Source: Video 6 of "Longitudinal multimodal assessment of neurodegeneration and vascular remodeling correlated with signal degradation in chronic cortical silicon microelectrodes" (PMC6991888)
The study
The authors implant single-shank silicon microelectrodes at an angle into the cortex of adult male Thy1-YFP mice under a glass cranial window, and follow vessels, neurons and recordings for months. Window-only mice are controls.

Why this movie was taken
It follows the deeper capillary network in one electrode-implanted mouse (G8, by the text) for about 1.5 years. Each frame is a projection of label-free OCT angiography, viewed from above, focused about 300-400 µm below the window, in the anaesthetised animal. Bright signal comes from moving blood cells, not a dye; brightness depends on flow, not linearly, and on light passing through overlying tissue. YFP is not shown. Sessions are registered to each other. The inset is a 2× zoom of the boxed region around the electrode; the electrode itself is not labelled. Printed time is weeks post-implantation (wpi), 1 to 82; the bar shows days (dpi). The protocol was weekly for 6 months, then monthly, so frames are not evenly spaced. Scale bars 200 µm.

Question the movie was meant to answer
Does the deep capillary network around the electrode change over the implantation period, and if so where and when?

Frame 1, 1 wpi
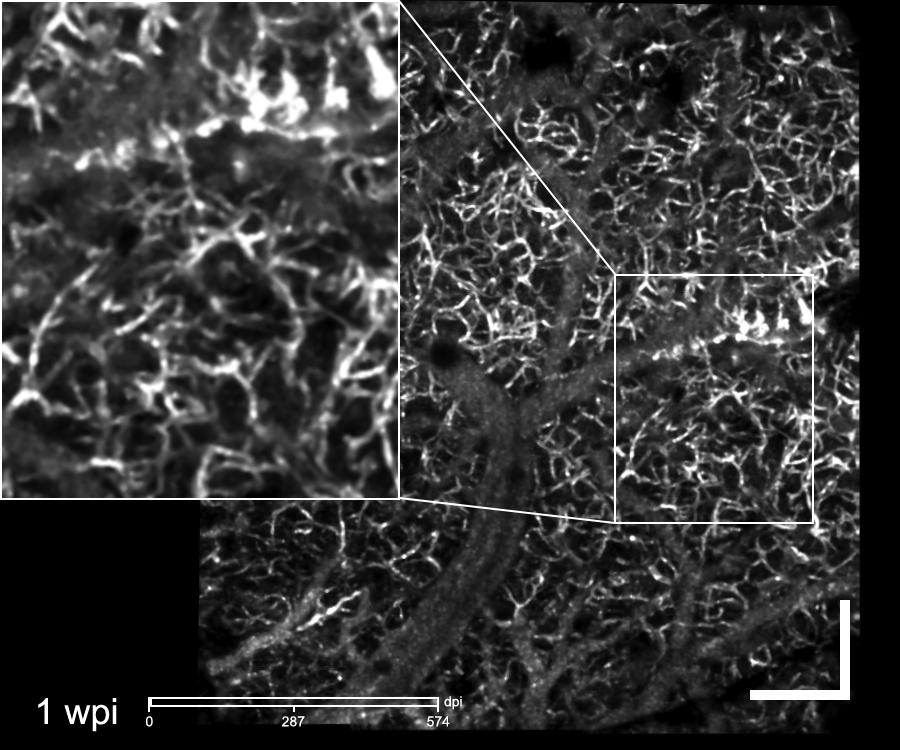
The living system is the capillary bed of mouse cortex, about 300-400 µm down. Arterioles dive from the surface and feed this mesh, where red cells pass in single file and deliver oxygen and glucose to neurons, before ascending venules drain it to the surface. Endothelial cells form the tubes, with pericytes and astrocyte endfeet around them. An implanted shank cuts and displaces some vessels, and in other implant studies it provokes microglia and astrocytes. The experiment asks whether the surrounding bed then loses, regains or rearranges perfused capillaries over 1.5 years.

In this first session, which the day bar places within a few days of implantation, most of the bed is perfused: moving blood cells trace a looping mesh across the field. Near the implant, flow persists in branching capillaries, but the network is uneven, with long, fairly straight segments and a poorly filled strip beside a row of very bright, beaded signal. That strip could reflect vessels lost or pushed aside at insertion, stalled flow, or shadowing by the large surface vessel whose broad, dim trace crosses here. The bright row may be strong flow or signal altered by the shank, so I would not read it as hyperperfusion. Without a pre-implant image, injury cannot be separated from native anatomy; this is the baseline for later change.

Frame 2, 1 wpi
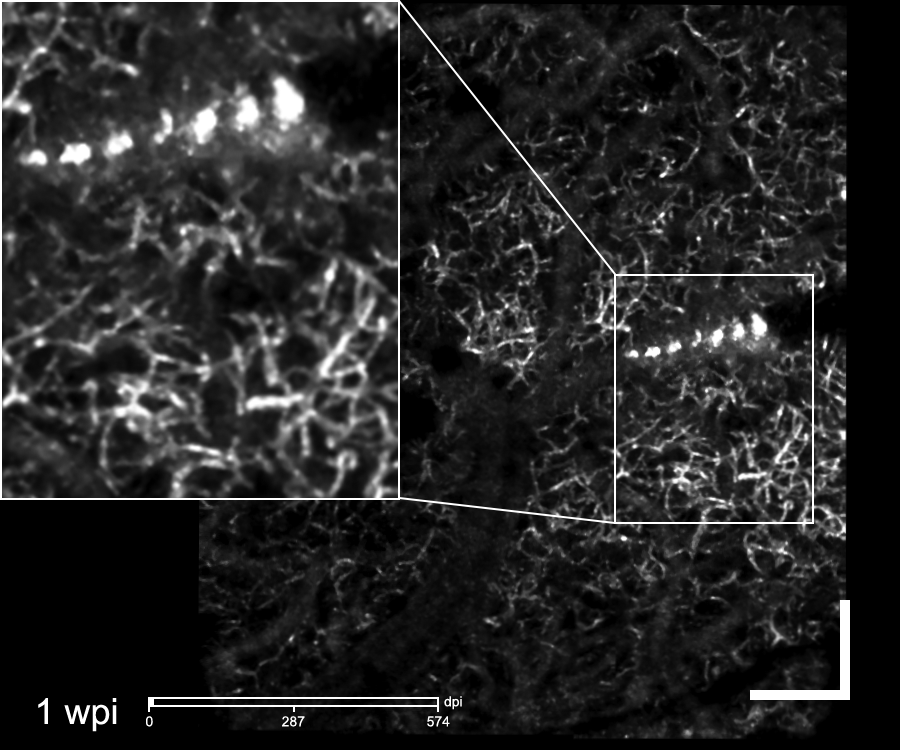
By about the end of the first week, capillary flow becomes less detectable across most of the cortex in view, and the bed beside the implant is part of that fall. Branching capillaries visible earlier next to the shank are now fragmented and faint, and a dark area has enlarged at one end of the row. Yet the area covered by perfused vessels falls by roughly a third to a half both in the nearest strip and far from the implant, so a separate local loss cannot be shown. The dense lattice farther from the shank still carries moving blood cells.

A second implanted mouse dims just as strongly at this stage, whereas window-only mice change much less, so swelling, haze or lowered flow after implantation is plausible; a focus shift or anaesthetic state could contribute. In other implant studies, flow drops out around an inserted shank (PMC7011942) and pericytes constrict nearby capillaries (PMC13689752), so some local stalling is possible. The bright row now resolves into spots about 43 µm apart, so regular that they are probably device contacts rather than strong blood flow. Whether these capillaries are gone or only silent depends on whether they return.

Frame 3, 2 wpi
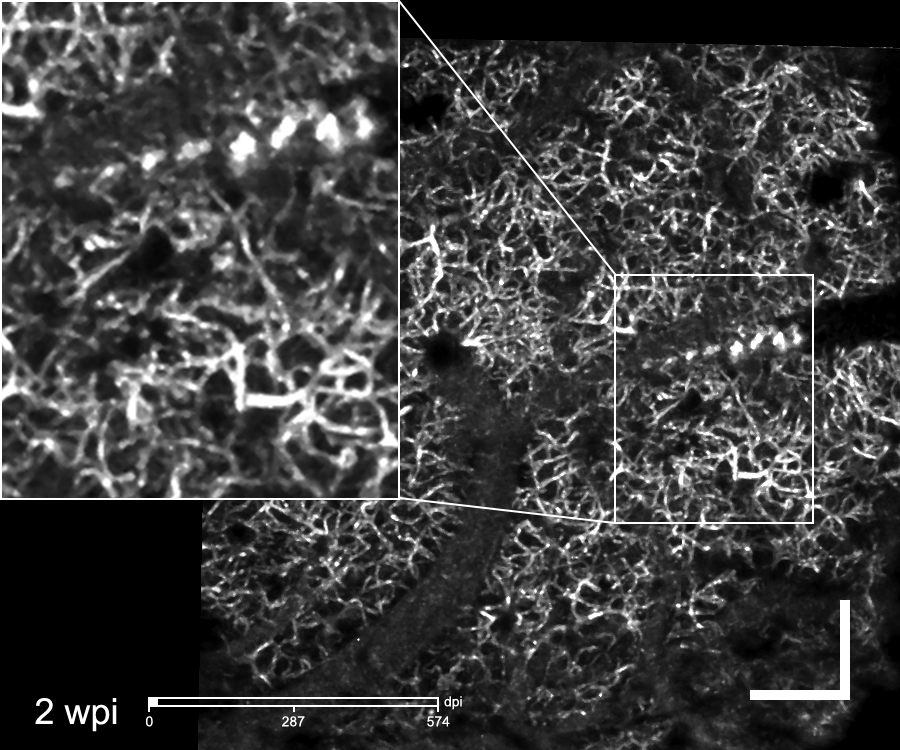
Moving blood cells are again detectable through almost the whole bed, including far from the implant, so most of last session's loss was poor signal or a general change in flow state rather than capillary death. The bed beside the shank also regains perfused segments, but less completely. A short, thick vessel visible in both sessions now joins a lit upright branch, and a long, fairly straight vessel carries flow from near the shank into the dense lattice. A sparse band still borders the row of spots, and a small dark gap sits among the recovering vessels.

Stalled capillaries reopening as swelling or plugs clear would fit, probably more simply than new growth, though sprouting within weeks is possible. A shifted focal depth could also expose different vessels. The spots now lie roughly 30 µm closer to that thick vessel, so tissue or shank may have shifted, or registration may be imperfect. The persisting band is the better candidate for local injury, although shank shadowing remains possible.

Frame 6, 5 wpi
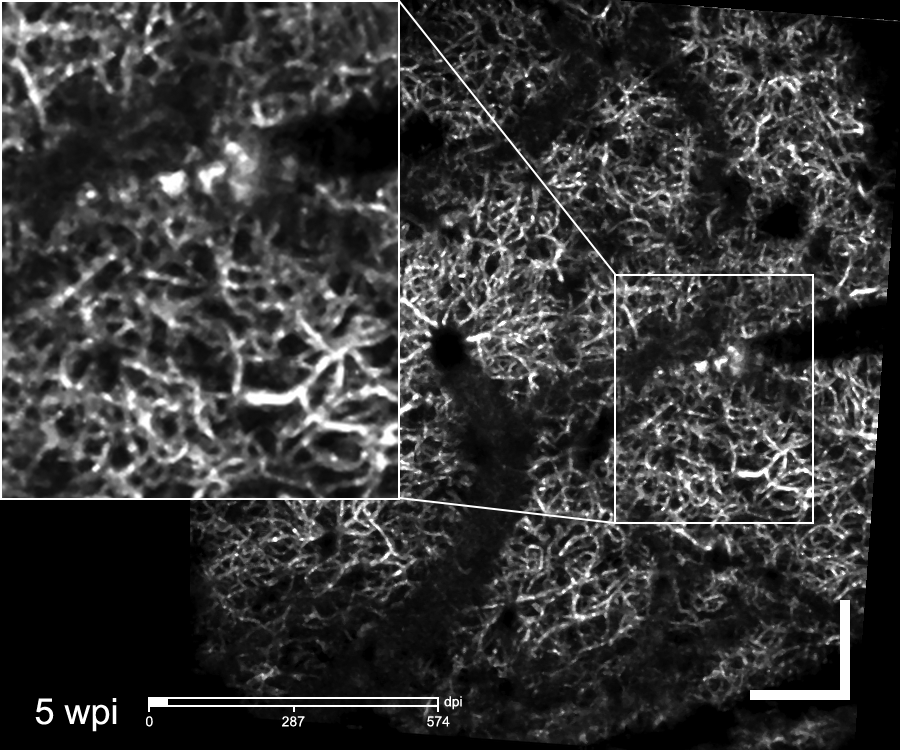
The sparse strip between the shank and the deep lattice narrows over these three weeks, partly because capillaries there carry detectable flow again and partly because the shank and this tissue draw together. At 3 wpi the strip still separates the lattice from the row of spots; by 5 wpi a fine mesh of moving blood cells nearly reaches them, and the small dark gap has filled. Perfused area within about 50 µm of the row rises by roughly half from 2 to 5 wpi, but along a fixed band of tissue the gain is smaller. Reopening of stalled segments, sprouting and remodelling are all possible; no sprout can be followed.

The row has moved about 15 µm sideways toward the thick vessel since 2 wpi, which itself stays put. Imaging a deeper plane through an angled shank would shift the spots along the shank, not sideways, so this looks like real relative movement. Depth has probably changed as well: the shank's dark shadow reaches farther in, the upright branch weakens, a branching tree beside it brightens and the straight vessel is no longer clear. The band on the opposite side remains sparse, so I would narrow my earlier injury candidate to that side, where overlying vessel or shank shadowing could still explain it.

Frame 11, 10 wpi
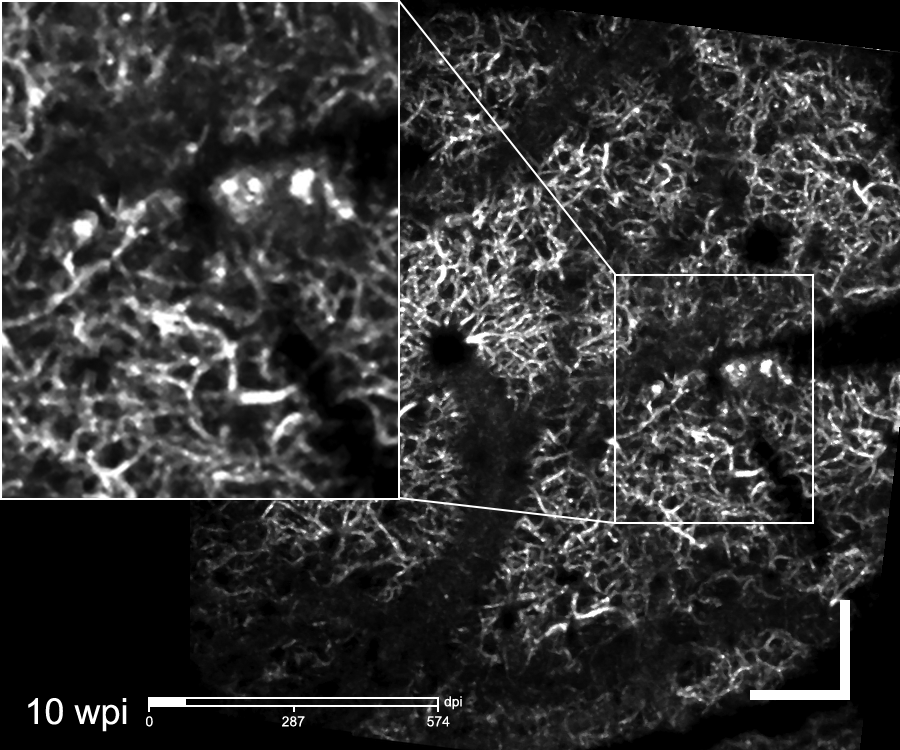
The capillary bed beside the shank holds its recovered state from 5 to 9 wpi, then loses detectable flow along one narrow, sharp-edged streak at 10 wpi. Until then, the thick vessel and its branching tree recur each week and a fine mesh stays close to the spots, even as the spots shift along the shank with changing imaging plane. That persistence makes the earlier regain more likely real recovery than a focus effect. The straight vessel I called unclear at 5 wpi is clear again at 6 and 10 wpi, so it was probably out of plane, not lost. Meanwhile the row has edged about 25 µm farther toward the thick vessel, which has hardly moved, so the shank is probably creeping through this bed, or the bed past it.

The streak cuts the thick vessel and tree abruptly, ignoring their branching, and roughly lines up with a break in the spots. Occlusion should follow the vessel tree, so something overlying, such as debris on the window or a surface bleed, probably shadows them. Focal injury cannot yet be excluded; return of the same branches would favour shadowing. Capillaries on the opposite side also look fainter, perhaps for optical reasons.

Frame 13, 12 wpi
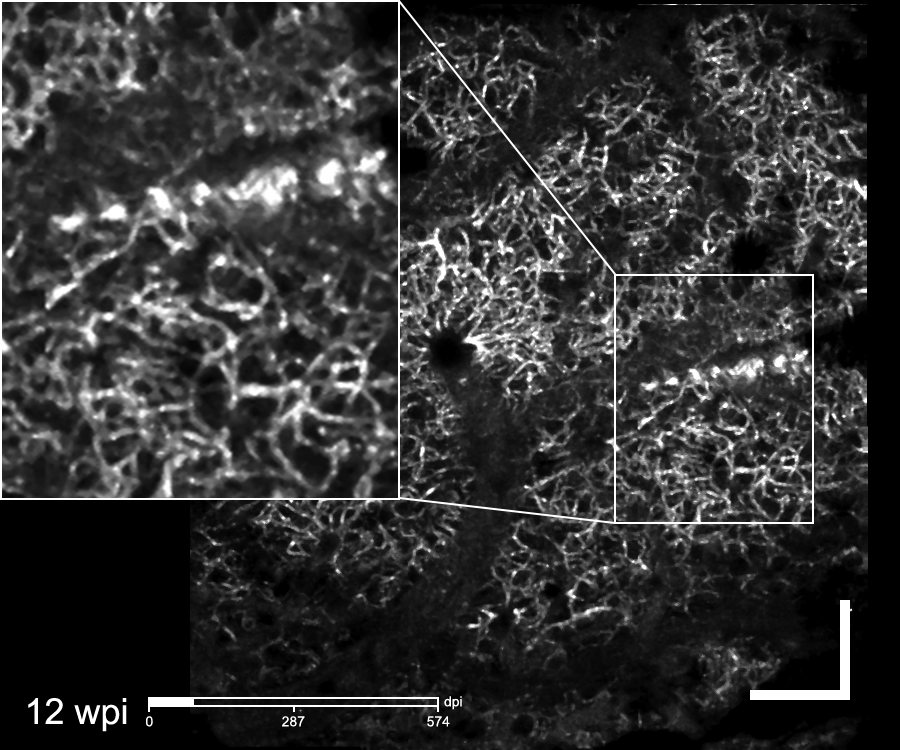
The capillaries blanked at 10 wpi are carrying blood again, in the same architecture. By 11 wpi the streak is gone and the thick vessel runs unbroken into its branching tree, and at 12 wpi the same junction persists. A whole set of branches returning in place within a week favours a passing shadow over focal injury. Rebuilding a destroyed bed would probably take longer and leave a different pattern, though brief stalling is not strictly excluded.

At 12 wpi the bed on the lattice side is a well-perfused mesh of closed loops, and the straight vessel reaches the row of spots. The thick vessel looks thinner and dimmer, but the spots now extend farther along the shank and its shadow has receded, so a changed imaging plane explains this as well as reduced flow. On the opposite side, capillaries farther from the shank are clearer again, so their 10 wpi dimming was probably optical. The band nearest the shank stays sparse, and remains the unresolved candidate for lasting loss.

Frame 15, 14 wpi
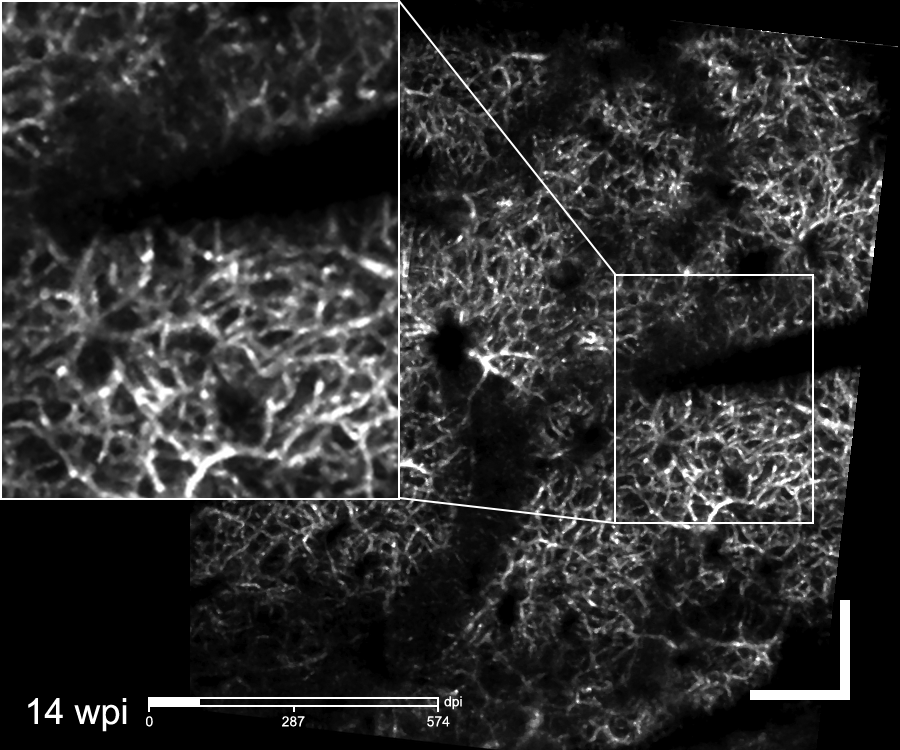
The capillary bed on the lattice side stays densely perfused, and the apparent rearrangement at 14 wpi is probably a different depth of the same cortex rather than remodelling. At 13 wpi the thick vessel is bright again and joins the same tree, so its dimming at 12 wpi was temporary and did not mark vessel loss. One week later that junction is no longer recognisable, and a different branched vessel appears farther from the shank. Branching also changes far from the implant, although the large dark spot to its side stays in place, which local injury would not explain.

The spots vanish as a straight-edged dark wedge spans the region, as expected if the plane now lies deeper, beneath the angled shank. Capillaries carry blood right up to the wedge on the lattice side, arguing against a broad dead zone there. The opposite side remains sparse beyond the wedge, but with this depth change the frame cannot separate lasting loss from shadowing.

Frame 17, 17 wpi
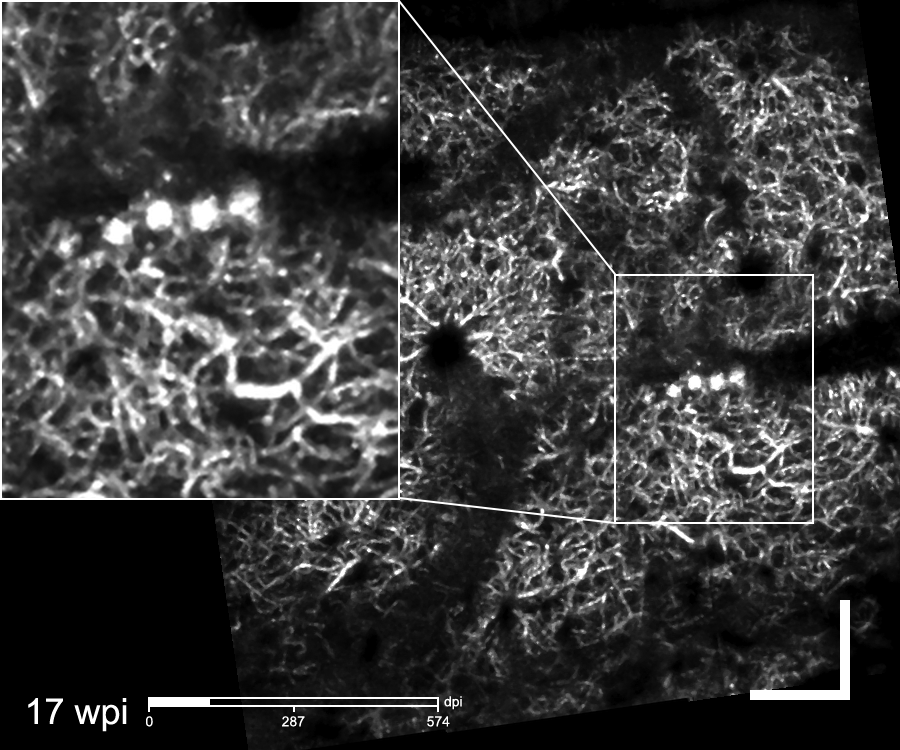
The capillary network seen before 14 wpi was still there and perfused, so that session's apparent rearrangement was a depth change rather than remodelling. At 15 wpi the thick vessel and its branching tree are back at the same junction, while the branched vessel that had appeared farther from the shank is still visible. By 17 wpi that second vessel has mostly faded and more spots line the shank as its dark wedge recedes, as expected if the plane moves progressively shallower. A branch running from the thick vessel away from the shank is brighter at 17 wpi; depth or redistributed flow could explain it.

On the lattice side, closed capillary loops reach almost to the spots, so oxygen supply there probably remains close to the device. On the opposite side, a perfused vessel now runs along the shank's shadow with fine branches behind it. That narrows the candidate for lasting loss to the still sparse patch beyond the spots, where overlying shadow remains possible.

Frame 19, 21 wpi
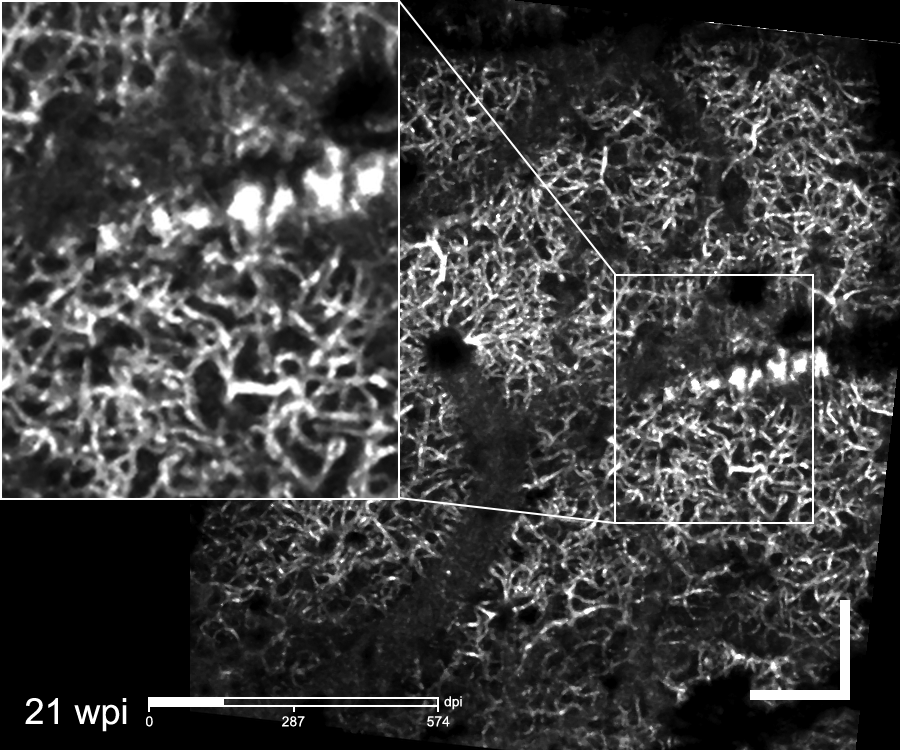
The capillary bed on the lattice side stays open and perfused, and I see no convincing loss or growth there from 17 to 21 wpi. The thick vessel keeps its position, and closed loops surround it and reach nearly to the spots. Its upright branch, the far side of its tree and the branch leading away from the shank are clear at 17 wpi but fade or change course by 21 wpi. Over the same weeks the spots extend along the shank and its shadow recedes, so a shallower plane explains this better than pruning, and makes depth the likelier cause of that branch's brightening at 17 wpi.

The slow drift is now large: since 2 wpi the row has moved about 60 µm sideways toward the lattice, while the distant penetrating vessel has stayed within about 10 µm. Loops near the spots are therefore partly tissue the shank has approached, not only tissue that recovered. The opposite side is the ground it has left. Farther from the shank capillaries there form a clear mesh, but next to the spots there is only hazy, broken signal, with about half the perfused area of the lattice side. Stretching or injury in the shank's wake could cause that, as could overlying shadow.

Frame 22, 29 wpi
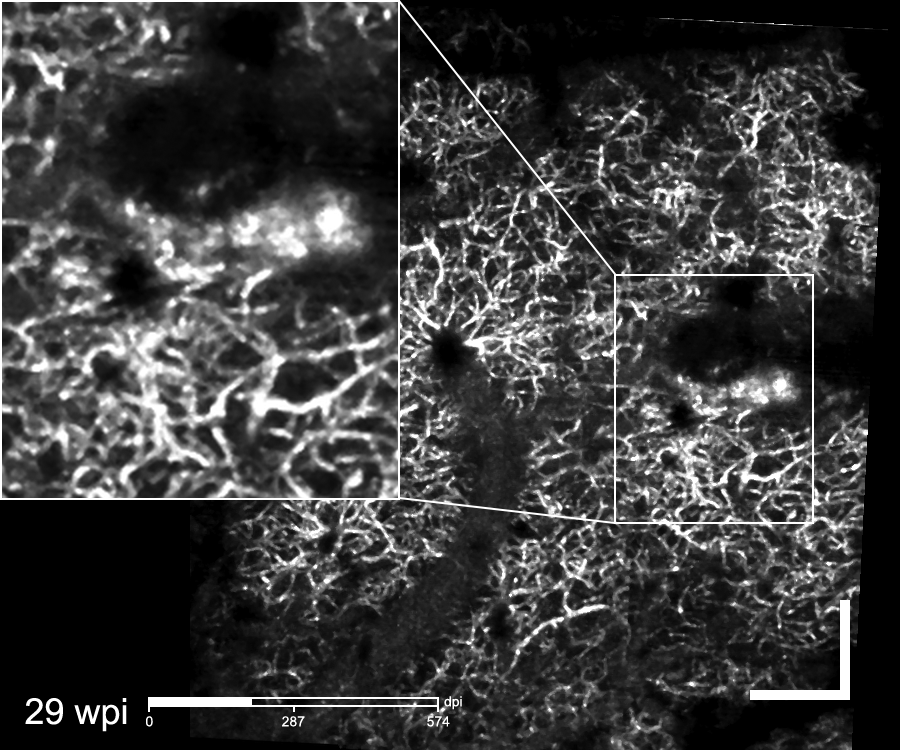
The capillary bed on the trailing side of the shank drops out sharply between 25 and 29 wpi, after staying stable from 21 to 25 wpi. A perfused branch still crosses that side at 23 and 25 wpi, so it was not simply dead tissue. By 29 wpi a patch about 280 by 200 µm is almost signal-free: 70-120 µm from the row, perfused area falls from about a fifth to 1%, while the lattice side and distant cortex hold their coverage. This is the first abrupt, clearly local loss of detectable flow in the series.

The discrete spots give way to a hazy, tangled cluster, and a new dark spot lies near the shank on the lattice side. The thick vessel still carries blood but, with its tree, sits roughly 40 µm from its earlier place, pushed away from the shank and along it, while the large dark spot far from the implant barely moves. That suggests local displacement, perhaps from shank movement, swelling or a bleed that compresses capillaries. Neuronal YFP, shown for the same session in the study's merged movie, is missing from the patch too. A flow stall alone would not hide it, so pooled blood or swelling that blocks light is likely to contribute; in another implant study, superficial bleeding shadowed OCT signal in this way (PMC7011942). Tortuous new vessels could contribute to the cluster, but so could distorted device signal. The darkness alone cannot prove vessel loss.

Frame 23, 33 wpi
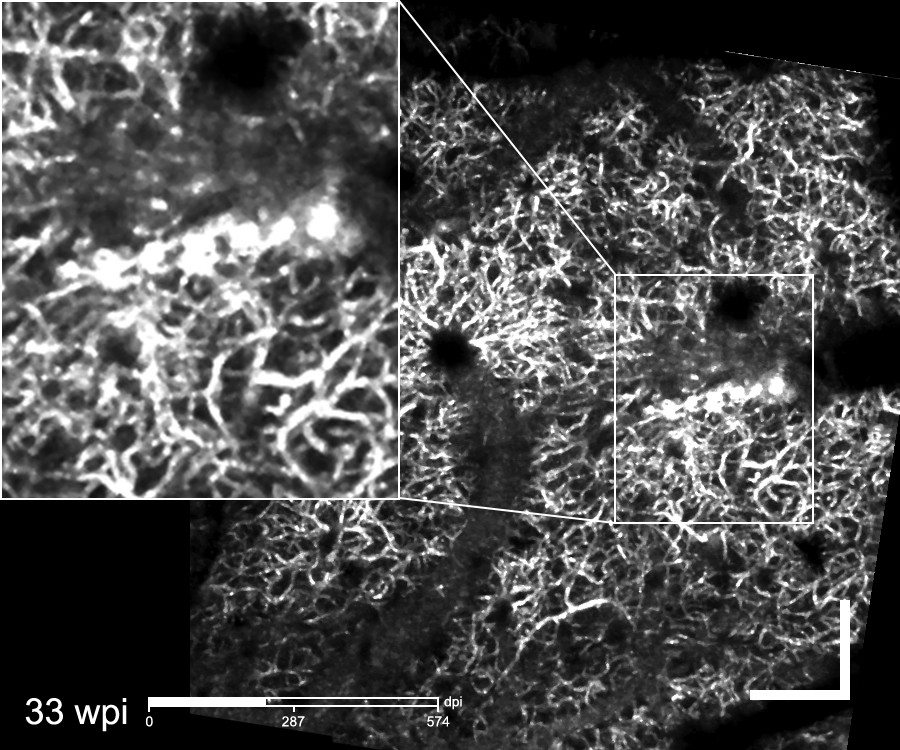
The capillary bed beside the shank partly regains detectable flow at 33 wpi, so much of the 29 wpi darkness was reversible: shadowing, or capillaries briefly stalled by compression, rather than widespread vessel death. On the lattice side, the dark spot near the shank is replaced by signal, and fine closed loops again reach the device. The tangled cluster is once more a discrete row of spots, so it was probably distorted device signal rather than tortuous new vessels.

The thick vessel and neighbouring mesh have moved about 25 µm back toward the row, but they remain roughly 20 µm farther along the shank than at 25 wpi, so the tissue has not fully returned. Local swelling or a bleed resolving would fit, though changed tilt or registration could contribute. Branches differ around the thick vessel, so depth has probably changed too.

On the opposite side, capillaries farther from the shank return, but beside the spots there is mainly haze with isolated bright points, and neuronal YFP in the same session's merged movie is still nearly absent there. Recovery on that side is therefore incomplete. The brighter field overall helps reveal the returning signal, and lasting loss remains unresolved.

